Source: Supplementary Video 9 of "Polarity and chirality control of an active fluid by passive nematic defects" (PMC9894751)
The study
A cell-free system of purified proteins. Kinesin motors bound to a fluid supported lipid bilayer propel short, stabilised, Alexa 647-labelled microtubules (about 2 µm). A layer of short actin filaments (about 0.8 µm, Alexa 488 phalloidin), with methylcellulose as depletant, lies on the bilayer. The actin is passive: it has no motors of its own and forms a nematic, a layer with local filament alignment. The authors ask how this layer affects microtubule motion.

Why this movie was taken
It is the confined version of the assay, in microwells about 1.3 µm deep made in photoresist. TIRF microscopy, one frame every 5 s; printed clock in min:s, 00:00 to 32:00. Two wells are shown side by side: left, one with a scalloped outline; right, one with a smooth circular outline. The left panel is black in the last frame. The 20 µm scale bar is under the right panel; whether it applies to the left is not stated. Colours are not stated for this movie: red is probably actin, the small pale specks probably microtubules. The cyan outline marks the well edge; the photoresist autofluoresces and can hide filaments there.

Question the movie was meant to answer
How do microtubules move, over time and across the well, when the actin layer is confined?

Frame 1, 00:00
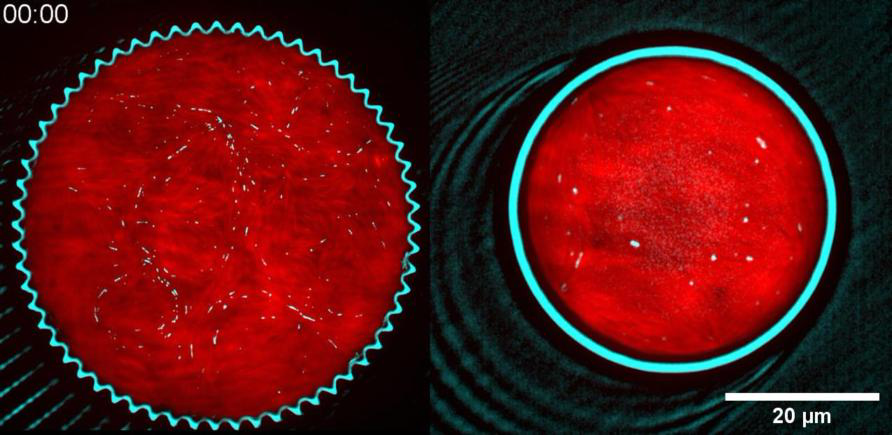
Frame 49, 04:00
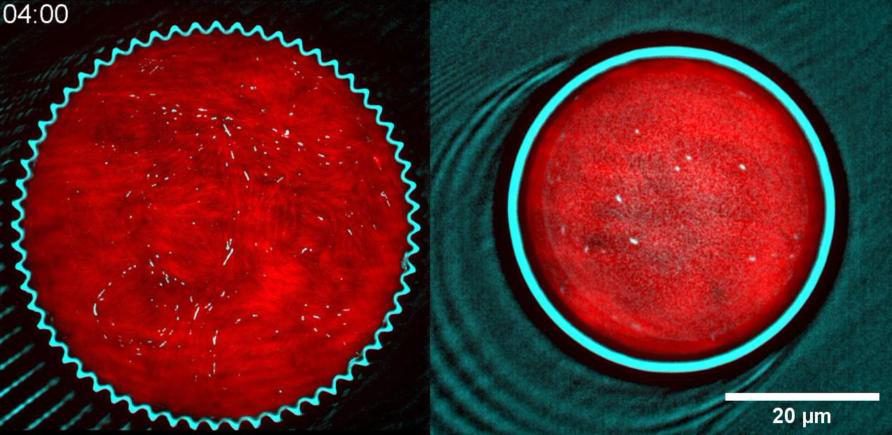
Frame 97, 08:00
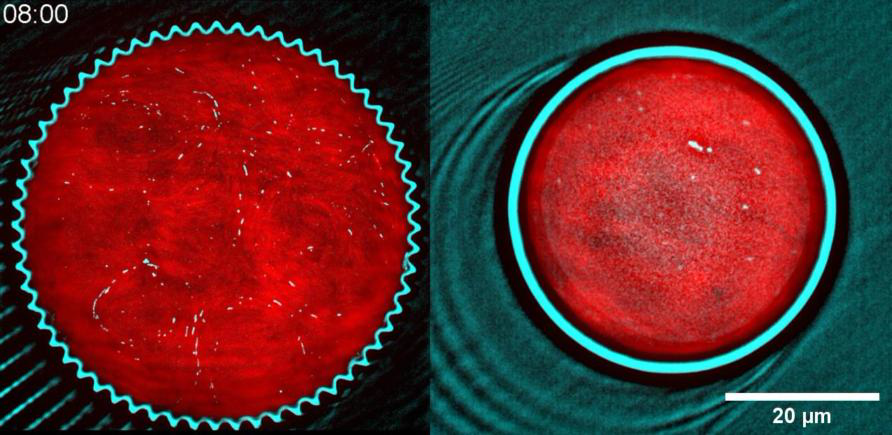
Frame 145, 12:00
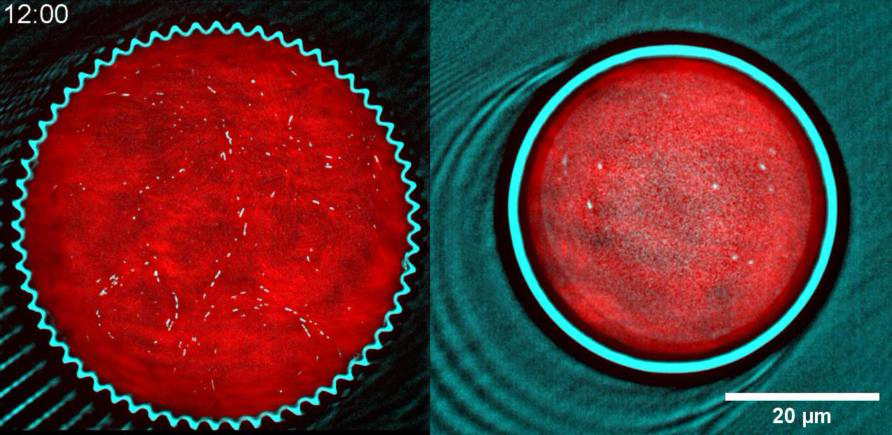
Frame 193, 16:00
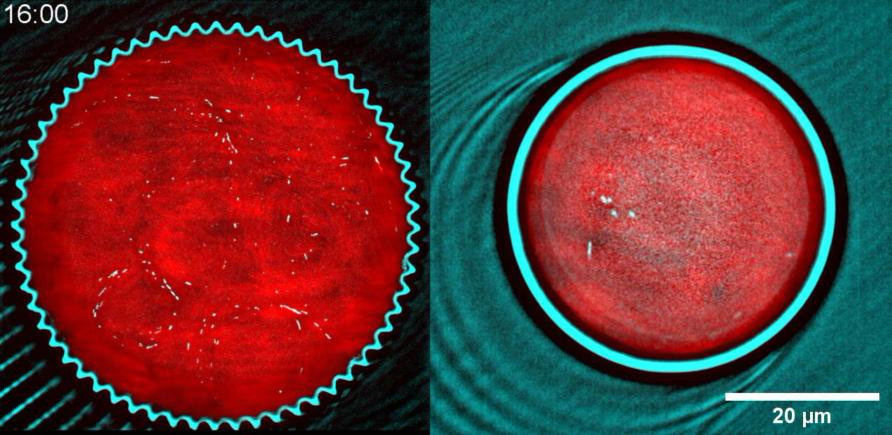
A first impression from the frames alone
Mostly one-way traffic on a guide that should be apolar. Seen: the lower-left loop runs clockwise for about 25 min, the central file climbs to the hub, and the smooth well's inner circuit stays counterclockwise for 32 min although only a few, widely spaced microtubules use it. Known: a nematic has an axis but no head or tail, so aligned actin should allow both directions. Alignment can explain the routes but not the choice of direction. Dense traffic could sort polarity through collisions, but the smooth well seems too sparse for that. Guesses: a few microtubules that cannot reverse keep lapping a closed circuit; +1/2 defects, which are polar, act as one-way funnels; or passing microtubules leave a polar tilt or splay in the actin.

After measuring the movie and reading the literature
One-way microtubule lanes, already published
In both wells microtubules mostly travel one way along many, though not all, lanes of aligned but headless actin; the source paper already reports this and attributes it to defects in the actin that act as one-way funnels, a cause this movie fits but cannot prove.

Microtubules here are driven along an actin layer that has an axis but no head or tail. The first reader noticed that traffic is nevertheless mostly one-way. On the routes named, that is correct. In the scalloped well's lower-left loop crossings are 40:0, 58:0 and 43:4 clockwise, and the central file is 25:1 upward. In the smooth well the upper arc is 20:2 and the lower 10:1 counterclockwise. Kymographs confirm it by eye. Over all passages the local majority is 0.84 and 0.94, against 0.59 and 0.66 by chance. The two fields of Video 3 give 0.99 and 0.91; the one no-actin control gives 0.665 against 0.638.

It is not a general rule. The lower-right arch is 34:17, 55 of 205 well-aligned scalloped cells have a majority below 0.7, and the smooth well has 15 counterflow fragments.

Lapping explains much of the persistence. About 20 microtubules circulate in the loop, already 23:1 at the start, so its crossings are not independent and the choice of direction was not filmed. Entrants are 9:1, by a definition that could include strays. In the smooth well six crossings within less than one circuit go with the flow and one against, suggestive but not significant alone.

The likely chooser is the +1/2 defect funnel, one of the reader's guesses. Three junctions are clearly rectified, the loop apex most of all (49 in and none out on one side, none in and 42 out on another), but others are mixed. That they are +1/2 defects is untested here: the actin channel gave no reliable director. Collisions seem less likely because the sparse well is also polar, though that comparison rests on 14 cells. A polar mark in the actin has no support, but tilt cannot be seen in these images.

The source paper already reports this as its central claim. Streams are polar in a nematic guide; +1/2 defects admit microtubules from one side and eject about 90% one way (14 of 15). Simulated particles reproduce the polarity without interactions, and symmetric fields give none. Fig. 6c marks the central counterclockwise loop in what looks like this smooth well. New here are only counts by route. The two-way lanes in one scalloped well are a minor open point, not a finding. The observation is real, published and explained in print.

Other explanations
1. The same few microtubules keep lapping. A strong contributor to persistence; about 13% likely as the main cause. For: about 20 tracks circulate per window, the loop path equals only about 48 loop lengths, and recorded entrants are few; smooth-well path equals about 8.8 circuits (4,750 px of 540 px). Against: entrants 9:1 and 4:0 (weak definition); six crossings by different microtubules in the smooth well, 6:1, not significant alone; lanes not drawn as circuits are also one-way, 25:1, 37:3, 20:1, though some may belong to longer circuits.

2. Collisional polarity sorting. About 5%. For: the loop is dense, and loop crossings are the cleanest. Against: the sparse smooth well is at least as polar (0.94), but from 14 cells with possible re-lapping, so this comparison is weak. No-actin microtubules stay near chance, but they also lack alignment (S = 0.37), so that control does not isolate collisions. The paper's simulations need no interaction.

3. Passing microtubules leave a polar mark in the actin. About 2%. For: a faint dark line along the loop. Against: about 2-5 grey levels deep of 150-185, present in frames 1-60 and not clearly deepening. A polar tilt itself cannot be tested in these images. The paper reports recovery after deformation.

4. Artefact. Under 1%. Continuous kymograph lines; near-chance result in the control.

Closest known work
PMC9894751 (the source; opened and read). Same system, movie, finding and proposed mechanism. Left as new: only route-by-route counts, an attempted split of residents from entrants, and a measure of two-way lanes in Video 9.

No other paper was opened. Seen as abstract openings only: PMC11923915, ratchet- and splay-shaped walls rectifying nematic-like neural progenitor cells, which differs in using shaped walls and living cells; PMC6198040, polar or nematic microtubule networks made by crosslinking motors, with no passive guide. The paper itself cites earlier bacteria-in-liquid-crystal and actin-gliding studies for related effects; my searches did not return them.

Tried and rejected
Director and defect map from the actin channel: failed, so no defect is identified in this movie. Junction in/out counts were used instead; the junctions were picked by me after seeing the tracks, and some are not rectified.

Actin scar along the loop: the first map subtracted microtubule signal and darkened lanes by construction. In the raw median the dip is tiny and does not clearly grow.

Rejection of against-flow microtubules in the smooth well: 15 counterflow fragments up to frame 265 and none after, but microtubules also become fewer, so no claim is made.

Scale: long-mover median speed is 2.25 px/frame left and 5.08 right. The scale bar may not apply to the left well; inferred only, and no micrometre value is used.

Gates and lanes were drawn after seeing the tracks; the cell-based test does not depend on them. Its chance level treats track fragments as independent, so it overstates significance.

